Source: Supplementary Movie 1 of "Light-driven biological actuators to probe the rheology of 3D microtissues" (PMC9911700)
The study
The authors build 3D microtissues from mouse NIH 3T3 fibroblasts in collagen I, each suspended between two T-shaped PDMS cantilevers. The cells stably carry a CRY2/CIBN optogenetic probe (opto-RhoA): blue light recruits the RhoA activator ARHGEF11 to the membrane. RhoA is a major regulator of cell contractility. Tissue stress and strain are monitored.

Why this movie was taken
To test stimulation of chosen parts of a tissue. One opto-RhoA microtissue is seen from above in brightfield (20x), its ends anchored on the left and right cantilevers. Its left half is illuminated at 40 s and its right half at 21 min; a blue rectangle marks the lit area. The standard pulse is 500 ms at 1.8 mW/mm². Top panel: brightfield; bottom panel: the same view with displacements tracked by particle image velocimetry against the t = 0 image, colour scale 0 (blue) to 6 µm (red). The clock runs 00:00 to 40:20 (min:s), about 20 s per distinct frame judging from the frame count. Scale bar 50 µm.

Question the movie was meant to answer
Does illuminating one half of the microtissue displace the tissue, and if so where, in which direction and over what time?

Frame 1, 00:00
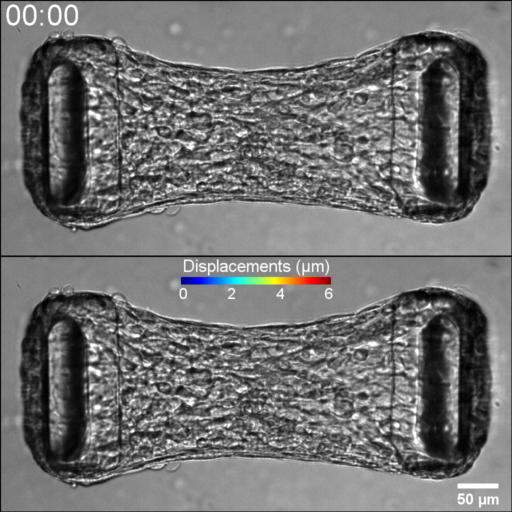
This microtissue is a living, pre-stressed cable: NIH 3T3 fibroblasts embedded in collagen I, gripping the matrix and pulling it against two flexible PDMS cantilevers. In such tissues, myosin II pulls on actin, and adhesions pass that force to collagen and neighbouring cells, so the cantilevers' bending resists and balances the contraction. RhoA sets the level of this tension, through ROCK and formins in fibroblasts generally. Here blue light should make CRY2 bind membrane-anchored CIBN, bringing ARHGEF11 to the membrane to activate RhoA. Lighting only one half asks whether local contraction stays local or drags the unlit half along, and how fast the tissue recovers, which depends on both its elasticity and its viscosity.

At 00:00 no light has been delivered, and the tissue is at its baseline. It is already under tension: its free edges curve inward to a waist about 170 µm wide between the broader, anchored ends, as expected when contractile cells pull between two fixed supports. Many cells and fibrous features run along the long axis, densest along the smooth edges, suggesting alignment with the main stress. Brightfield shows neither RhoA nor myosin, so activation must be inferred from movement. The displacement map is empty because this frame is its reference; zero displacement does not mean zero force.

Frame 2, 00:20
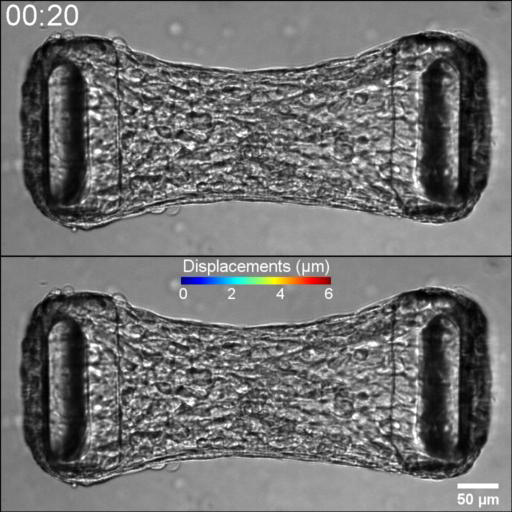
The microtissue holds its baseline: over these 20 s, still before any blue light, the cells' pull and the cantilevers' resistance stay in balance. The waist, the free edges, individual cell outlines and both anchored ends keep their positions, and no displacement is drawn over the tissue.

This stillness is probably dynamic. In fibroblasts generally, myosin II motors and adhesions keep turning over under basal RhoA activity while the summed tension stays nearly constant, so a lack of net movement does not mean the cells are idle. It also gives no sign that the imaging light is activating CRY2 enough to cause contraction, although one short interval cannot rule out slow drift. Fast, directed movement that begins after the left half is lit at 40 s could therefore be credited to the optogenetic pulse with more confidence.

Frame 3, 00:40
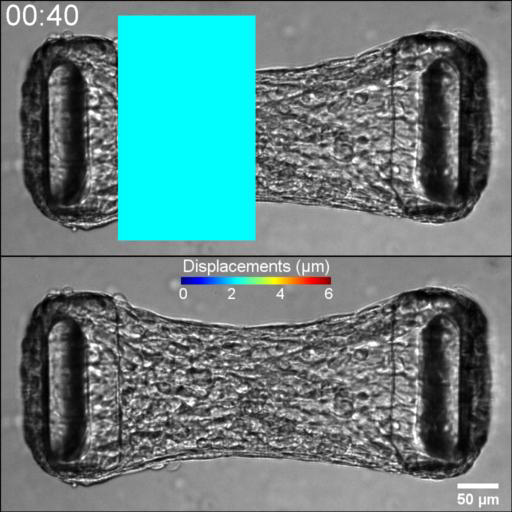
The fibroblasts in the left half of the suspended tissue now receive their blue light, but the tissue has not yet moved. The lit area runs from the inner edge of the left cantilever cap to the waist and spans the tissue's full width, so the right half serves as an internal, unlit control. In the displacement view, the cell outlines, free edges and both ends match the 00:20 frame and no displacement is drawn, so the force balance still holds at the moment of stimulation.

That is expected from the order of steps. In other cells, CRY2 binds CIBN within seconds of light, but RhoA must then load GTP, activate ROCK and raise myosin phosphorylation before tension grows, which usually takes tens of seconds. Because the CRY2–CIBN complex comes apart over minutes, even a half-second pulse should outlast itself as a signal. If the lit half then shortens, it should probably draw the unlit half toward it.

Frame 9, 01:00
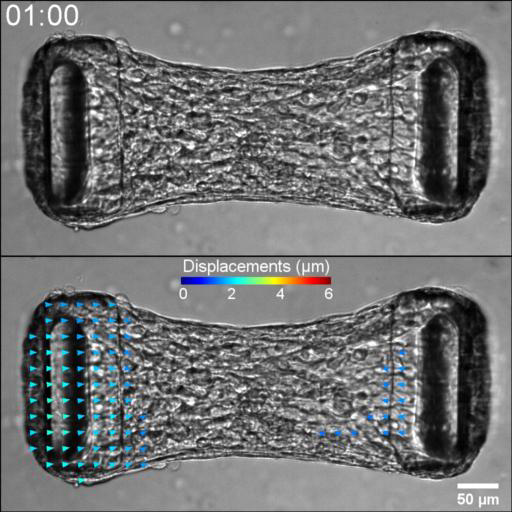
The lit fibroblasts are now contracting: within 20 s of the pulse, the left cantilever cap and adjoining tissue have moved inward, by about 2 µm at the cap and progressively less into the lit half. Motion reverses about two-thirds of the way from the cap's inner edge to the waist, so the lit half has shortened by roughly 1.6%. The onset after two still intervals supports a light-triggered response, probably through RhoA, ROCK and myosin II, and puts the delay at the fast end of the earlier estimate.

The unlit side responds too. The whole unlit half and the right cap shift by about 1–1.4 µm toward the lit half, almost as a rigid block, although few sites are drawn because the map omits displacements below about 1.3 µm. Collagen and cell contacts probably transmit the pull; these cells need not have activated RhoA. Much of the left–right difference can come from a sample drift of a few tenths of a micrometre toward the right cap, so the weaker movement there does not prove that the force is smaller.

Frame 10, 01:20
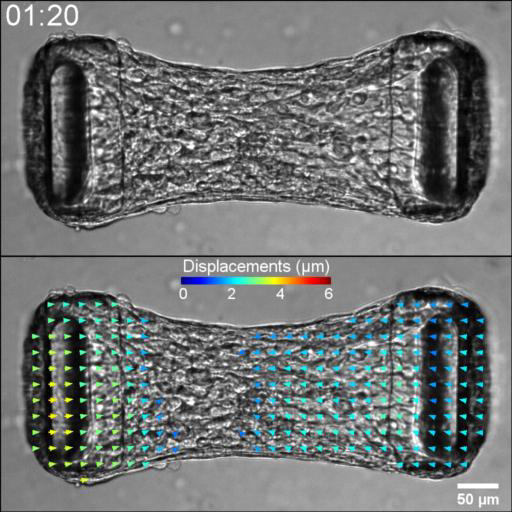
The contraction is still building 40 s after the half-second pulse, and both cantilevers are now being bent inward, so tension has risen along the whole tissue. The left cap has moved from about 2 to 3–3.5 µm. The unlit half and right cap, barely drawn before, now shift roughly 1.5–2.5 µm toward the lit half. Force balance along the suspended tissue would require this, because a local pull must be carried by unlit cells and collagen to the far anchor.

Opposing motions still converge in a nearly still zone inside the lit half, whose core has now shortened by about 2.7%, so most shortening sits where RhoA was targeted. The unlit half moves largely as a block. Displacement grows to about 2.5 µm some 50–60 µm beyond the waist and then stays level or eases slightly toward the right cap, so the outer unlit tissue carries the pull with little strain. The shortening just past the waist could reflect scattered light or cells spanning the boundary.

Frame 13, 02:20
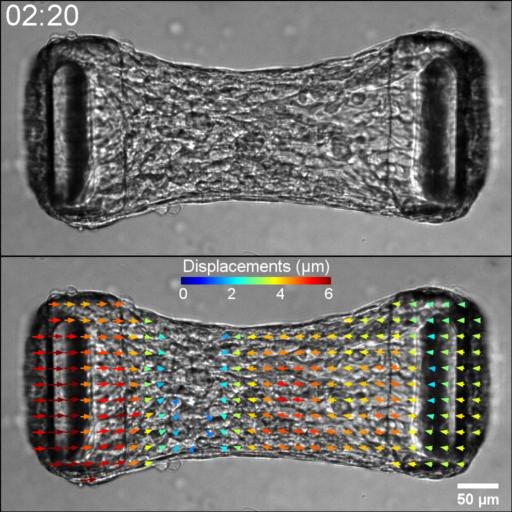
The lit half is still contracting 100 s after the pulse, but more slowly. The left cap moved fastest early in this interval, from about 3–3.5 to 5 µm, then crept to nearly 6 µm, where the displacement scale ends. Myosin activity is probably still raised because CRY2–CIBN unbinds over minutes, while the bending cantilevers push back harder and RhoA activation may be levelling off.

The unlit tissue now moves up to about 5 µm toward the still zone, which remains inside the lit half. Displacement peaks a short way beyond the waist and falls to roughly 2–4 µm around the right cap, so the outer unlit half is now being stretched, by about 1–1.5%, as a mostly passive load carrier would be. Between the inner edge of the left cap and the peak, the tissue has shortened by roughly 5%. Shortening extends slightly past the waist, perhaps through scattered light or cells straddling the boundary.

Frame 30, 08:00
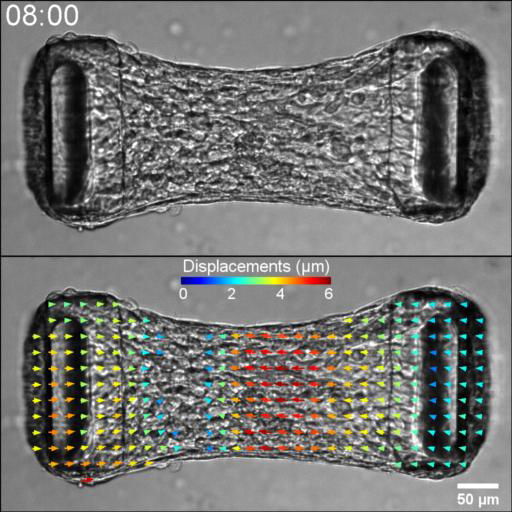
The lit half's contraction has peaked and is now being undone. Both caps crept inward until about 03:20–04:20, roughly three minutes after the pulse, reaching nearly 7 µm on the left and 3.5 µm on the right. They held nearly steady to 05:00, then sprang back: by 08:00 the left cap is at about 4 µm and the right near 2 µm. Because cap deflection reports tension, the added force has fallen by about 40%, probably as CRY2–CIBN unbinds, RhoA is inactivated and myosin is dephosphorylated. The left–right mismatch persists. About 0.5 µm of sample drift explains only part of it, and unequal cantilever stiffness is a possible contributor, so the caps' combined approach is the safer measure of tension.

The tissue lags behind its anchors. Cells just past the waist kept moving toward the still zone until 05:00–05:40, to about 7 µm, while the caps were already recoiling, and are still displaced by 5–6 µm. The region from the left cap's inner edge to there, shortened by about 6% at its peak, keeps about 4.5–5%. The outer unlit half, stretched by up to about 2.5%, keeps roughly 2%. Such retained stretch under falling tension suggests the unlit cells and collagen crept viscously and recover slowly.

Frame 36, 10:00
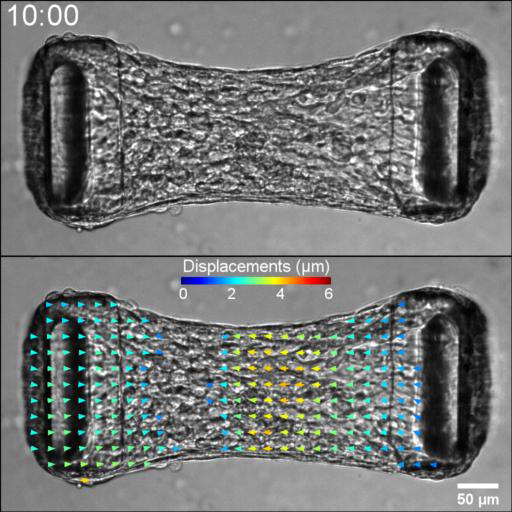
The lit half is still relaxing, and the two-minute decline is smooth with no rebound. This fits RhoA and myosin activity fading as CRY2–CIBN complexes dissociate, although neither is seen directly. The left cap returns to about 2.5 µm and the right from about 2 µm to roughly 1 µm, mostly below what is drawn, so the caps' combined deflection, and with it the added tension, has dropped by about another 40%.

Cells just past the waist fall from 5–6 to about 4 µm, and the still zone stays within the lit half. The span from the left cap's inner edge to the peak therefore re-lengthens, its shortening easing to 3–3.5%. The outer unlit half loses its stretch more slowly than its load, from roughly 2% to 1.6%. This lag strengthens the case for viscous creep there, either as slow viscoelastic recoil or as slipping and remodelling of cytoskeletal and collagen links, though lower contractile tone in unlit cells could also contribute.

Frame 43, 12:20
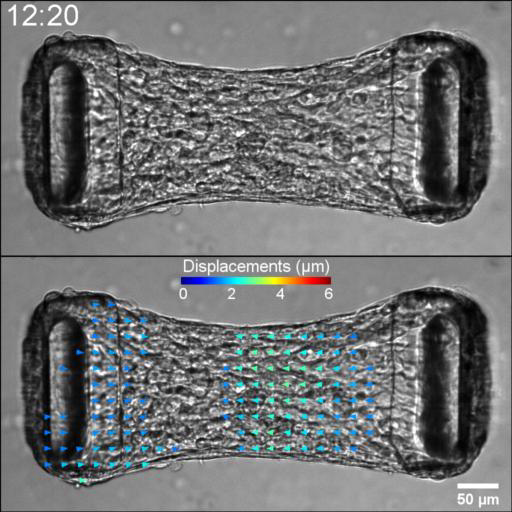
The lit half is still relaxing, and its added tension is now largely spent. The left cap recoils from about 2.5 to 1.3 µm, and the right cap is back within a few tenths of a micrometre of its start. Since 08:00 the caps' combined deflection has roughly halved every 2–2.5 minutes, with no jump. Such a steady fractional decay fits first-order loss of the signal, probably as CRY2–CIBN complexes come apart and RhoA and myosin activity decline, although tissue viscosity could also set this pace.

Cells just past the waist remain the most displaced, but slide back from about 4 to 2.5–3 µm, so shortening from the left cap's inner edge to there eases to roughly 2–2.5%. The outer unlit half gives up more stretch, from roughly 1.6% to 1%. It still lags the falling load, which has more than halved, but its steady recovery points to delayed viscoelastic recoil rather than purely irreversible slipping or remodelling.

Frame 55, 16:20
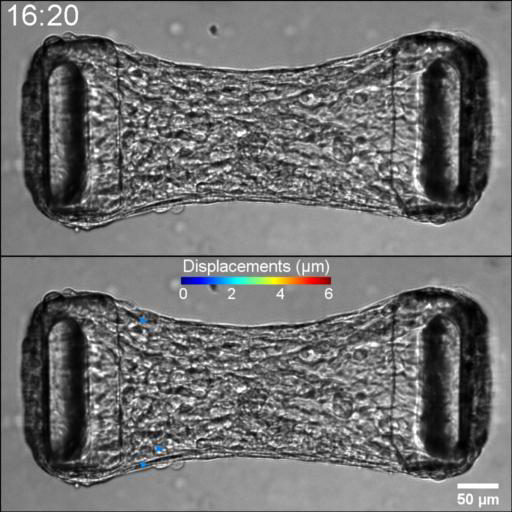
The cantilevers have regained their starting separation about 16 minutes after the pulse, so the extra tension from the lit half is essentially gone, while the tissue's curved edges show that the resting pull remains. The left cap had mostly dropped below the roughly 1.3 µm that is drawn by about 14:20. The cells have not fully returned: those just past the waist slide from 2.5–3 µm to about 2 µm at 14:20 and 1.4 µm now, just under the drawing limit. The core of the lit half is still about 1.4% short, half of its value at 12:20. This is what fading CRY2–CIBN, RhoA and myosin activity should produce, with elastic cantilevers and matrix pulling the tissue back out.

The outer unlit half recovers most of its stretch, from about 1% to 0.4%, so delayed viscoelastic recoil explains most of its behaviour better than lasting slip. Stretched microtissues elsewhere also relax and recover slowly, like viscoelastic solids (PMC7500532). The few sites still drawn near both free edges of the lit half, shifted by about 1.5 µm, are probably where the widespread residual shift just exceeds the drawing limit, not separate local rearrangements.

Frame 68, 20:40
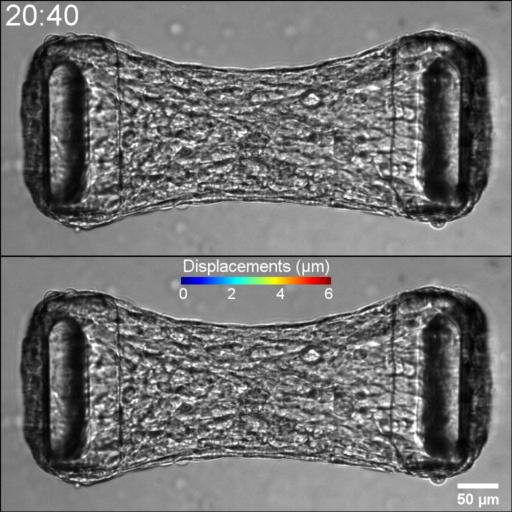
The microtissue's tension is back at baseline by 20:00, with both caps within a micrometre of their starting positions and the edges still curved inward. Its shape is not quite restored: the core of the lit half stays about 1% short, barely changed from 1.2% at 18:00, and the outer unlit half is about 0.4% stretched. Most of the response therefore reversed, as expected of a transient RhoA–myosin pull on a largely elastic tissue, but a slow viscous, remodelled or weakly contractile remainder persists. Single 3T3 fibroblasts with the same kind of probe regained their starting force 6–8 minutes after a pulse (PMC9989885), so this tail may belong to the tissue and its matrix. The last drawn sites near the lit half's free edges vanish after 18:20, which marks the drawing limit, not complete recovery.

At 20:20 the cell pattern changes abruptly throughout the tissue, and a rounded cell in the right half becomes more conspicuous, yet no displacement is drawn. Twenty seconds is too short for fibroblasts to rearrange so widely, so this is probably a refocus or a new recording, and the displacement map now appears to use a new zero. The right-half pulse will start from baseline tension in a slightly deformed tissue.

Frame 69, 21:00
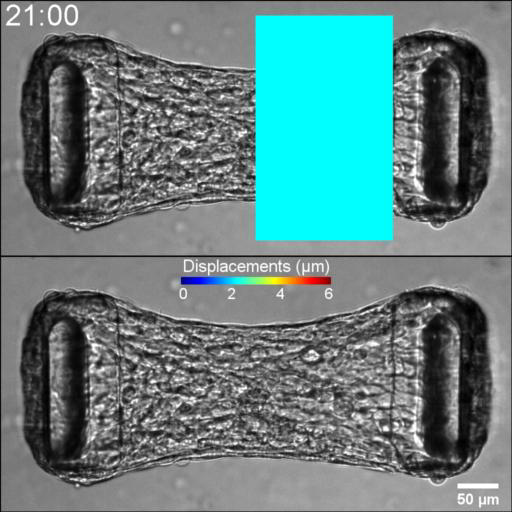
The fibroblasts in the right half now receive their pulse, but the tissue has not yet moved. Light covers its full width from the waist to the inner edge of the right cap, so the previously stimulated left half becomes the unlit control. Both caps, the free edges and the cell pattern match 20:40 and no displacement is drawn. As at 00:40, this stillness is expected, because ARHGEF11 recruitment, RhoA activation and myosin phosphorylation must come before tension rises.

With the added tension of the first response spent and most CRY2 probably back in its dark state, new movement should report mainly the right half's contraction. If contraction follows the light, the still zone should shift into the right half and cells near the waist should move right. The caps offer a separate test: tension is shared along the tissue, so if the right cantilever is stiffer, its cap should again end up bending less, even beside the contracting cells.

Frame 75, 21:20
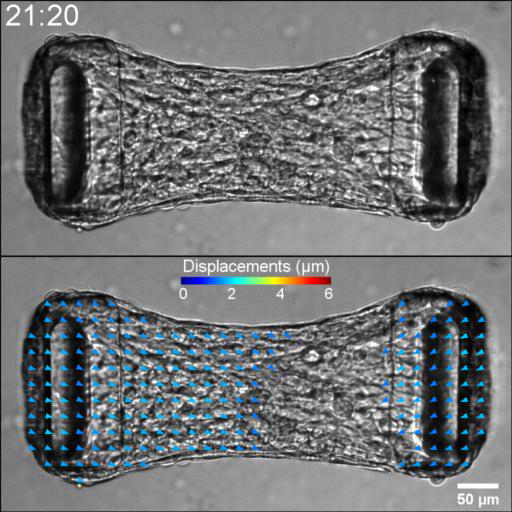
The fibroblasts in the right half are now contracting, again within 20 s of the pulse, and the pattern of motion has switched sides. The unlit left half and its cap shift about 1.5–1.8 µm toward the light, while the right cap and adjoining tissue move inward by about 1.5 µm. They converge on a zone inside the lit half where no displacement is drawn, so that half has shortened by roughly 1.5%. This reversal in the same tissue argues that the illuminated cells, probably through RhoA and myosin II, set where shortening occurs, rather than a built-in weak spot.

The left half moves almost as a block, with little measurable strain, as expected if its cells and collagen mainly transmit the pull to the far cantilever. The caps now deflect nearly equally, and the sample drift is at most a few tenths of a micrometre. A stiffer right cantilever alone cannot explain the earlier mismatch, because with shared tension it should have preserved it.

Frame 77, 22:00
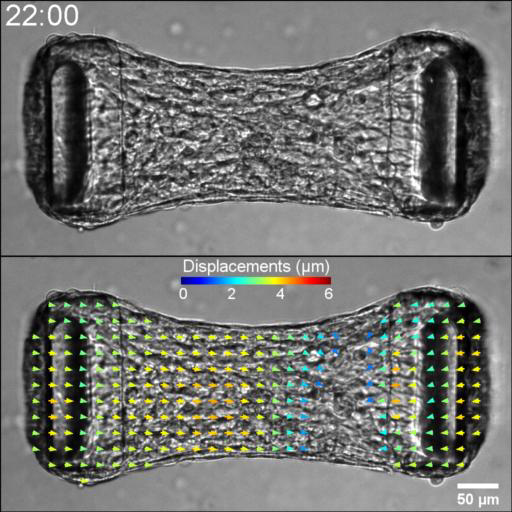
The lit right half is still contracting 60 s after its pulse, and tension keeps rising along the whole tissue: both caps move from about 1.5 µm inward to about 2.5 and then roughly 3.5 µm, with no plateau. RhoA-driven myosin activity is probably still building or high, since CRY2–CIBN complexes outlast the brief light.

The nearly still zone remains inside the lit half and narrows as motion toward it exceeds the drawing limit on both sides. The unlit left half no longer moves purely as a block: displacement rises from about 3.5 µm near its cap to just over 4 µm short of the waist, so this half is stretched by about 0.5%. From that peak to the right cap, the tissue has shortened by roughly 3.5%. This mirrors the first response, including shortening slightly beyond the illumination boundary, perhaps from scattered light or boundary-spanning cells.

Near-equal cap deflection persists as the load grows, so unequal cantilever stiffness remains a poor explanation for the first pulse's mismatch.

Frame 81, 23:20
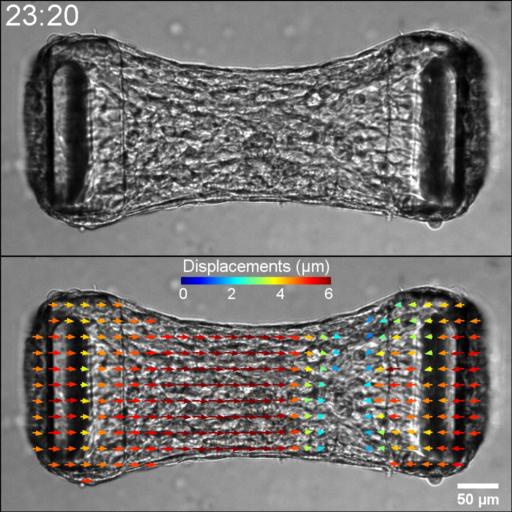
The lit right half is still contracting 140 s after its pulse, but the response is slowing. Most of this interval's added movement comes by about 22:40. From 23:00 to 23:20 the tissue only creeps, probably because RhoA and myosin activation are levelling off while the bent cantilevers pull back harder. Both caps rise from roughly 2.5–4 to 4.5–5 µm, so tension has grown along the whole tissue, and their near equality further weakens unequal stiffness.

The nearly still zone stays inside the lit half. The unlit cells around the waist are dragged toward it by about 6 µm, the scale limit, so their true peak may be hidden. Over the span used at 22:00, shortening has grown from about 3.5% to at least 5.5%, while the outer unlit half is stretched by at least 1%, as expected of a mostly passive load carrier. Because the steepest convergence lies clearly within the lit half, the earlier hint of shortening beyond its boundary looks less secure.

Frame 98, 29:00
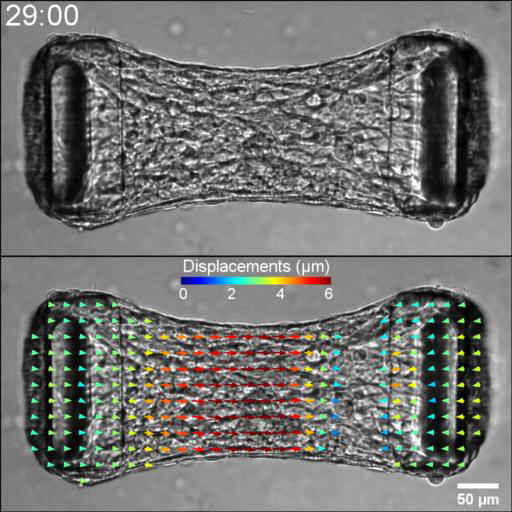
The lit half's contraction has peaked and is now relaxing. Both caps reach roughly 5–5.5 µm inward by about 24:20, hold until about 25:20, then recoil smoothly to about 3 µm each. Added tension has therefore fallen by more than 40%, probably as CRY2–CIBN dissociates and RhoA and myosin activity fade. The caps' combined approach peaks at about 10.4 µm, the same as after the first pulse, and its decline again begins some four to five minutes after light, so the size and lifetime of the tension rise look reproducible whichever half is lit.

The tissue again lags its anchors. Cells around the waist kept moving to more than 8 µm at 25:20–26:00, beyond the displacement scale, while the caps were already recoiling, and are still 6.5–7 µm toward the still zone. About 5.5–6% shortening remains from there to the right cap, down from just over 7%, while the unlit half keeps about 2.4% stretch, close to its peak of 2.6%, despite its falling load. The left half now shows the lag the right half showed earlier, so slow viscoelastic recoil is probably a general tissue property rather than a regional defect.

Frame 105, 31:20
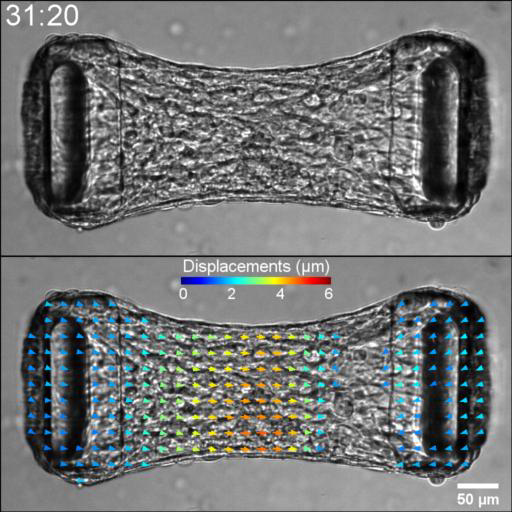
The lit half is still relaxing, smoothly and without rebound. Both caps recoil from about 3 to roughly 1.6 µm, so the added tension has nearly halved in 140 s. This resembles the first response's halving time of 2–2.5 minutes, suggesting that a shared process sets the pace, probably CRY2–CIBN dissociation with falling RhoA and myosin activity, although tissue viscosity may contribute.

Cells at the waist follow, sliding back from 6.5–7 to about 4.6 µm. Shortening from there to the right cap eases from 5.5–6% to 3.5–4%, while the unlit half loses far less of its stretch than of its load, from about 2.4% to 2%, consistent with delayed viscoelastic recoil.

With the waist off the 6 µm limit, the displacement peak is plain on the map and sits close to the illumination boundary. Tissue is stretched on its unlit side and shortened on its lit side, supporting contraction largely confined to activated cells and weakening the earlier suggestion of shortening beyond the boundary.

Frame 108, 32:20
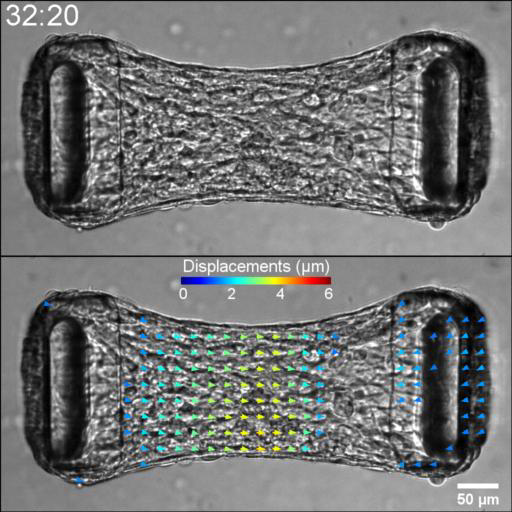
The lit right half is still relaxing, now with little added tension left at the anchors. Between 31:20 and 32:00 the left cap slides from about 1.5 µm to just below the roughly 1.3 µm that is drawn, while the right cap eases from about 1.5 to 1.4 µm and then to about 1.2 µm by 32:20. The caps thus recoil almost together: the left one seems to stop first mainly because it crosses the drawing limit first, and the remaining difference of about 0.2 µm is within small sample drift and should not be read as unequal force.

Cells at the waist fall from about 4.6 to 3.8 µm, and shortening from there to the right cap eases to roughly 3–3.5%. These strains compare points within the tissue, so uniform drift cancels. The unlit half still keeps about 1.7% stretch, even as its load drops. That lag fits slow viscoelastic recoil of collagen, cytoskeleton and their links, trailing the probable decline in RhoA and myosin activity.

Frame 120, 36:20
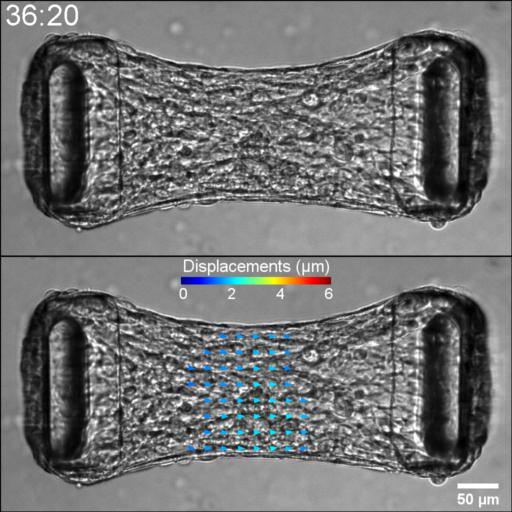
The lit right half has nearly finished relaxing, and the cantilevers have almost regained their starting positions. The right cap's last drawn shift fades by about 34:00, after the left cap's, and both caps are now within about 0.3 µm of where they began. RhoA and myosin activity have probably returned close to baseline as CRY2–CIBN dissociated.

Cells around the waist are the last to return, sliding smoothly from about 3.8 to 2.2 µm. Shortening from there to the right cap eases to roughly 1.5–2%, and the unlit half gives up more stretch, from about 1.7% to near 1%. Recovery after the load has mostly gone supports delayed viscoelastic recoil over permanent slip.

The waist seems to return later than after the first pulse, being about 2.2 µm off instead of 1.4 µm at this delay. Measured from the midpoint between the caps, however, the two residues are similar, about 2.2 and 2.0 µm. Most of the apparent difference therefore comes from a small overall shift during the first response, and the slow tissue recovery looks reproducible too.

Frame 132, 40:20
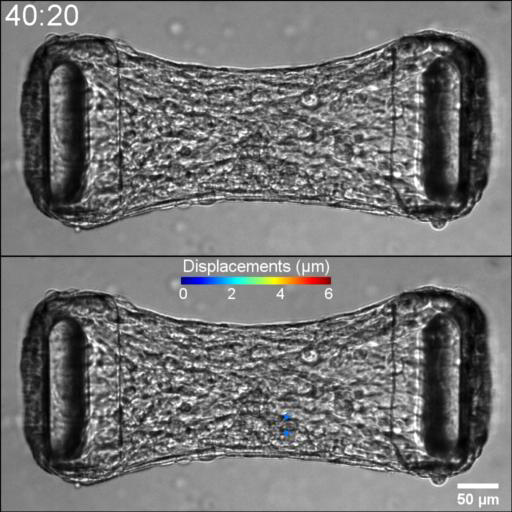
The microtissue is back at its resting force balance 19 minutes after the second pulse, with both caps within about 0.3 µm of their starting positions, so contraction of the right half, like that of the left, was a reversible rise in tension. The cells have not quite finished returning. Around the waist they slide back from about 2.2 to 1.3–1.6 µm, near the drawing limit, so only two sites just inside the lit half remain drawn. The lit core is still about 1% short and the unlit half about 0.6% stretched, much like the residue 19 minutes after the first pulse. This tail outlasts cap recovery by at least four minutes, as expected if collagen and cytoskeleton recoil slowly after RhoA and myosin activity fade, though weak lingering contraction or slight remodelling could contribute.

Across both pulses, light set where the tissue shortened. Unlit cells and collagen carried the force and were drawn toward the lit half within 20 s. The caps peaked after about three to three and a half minutes and the tissue near the waist after four and a half to five. Recovery took 15–20 minutes and left about 1% of shortening. The inward-curved edges show that resting tension persists.

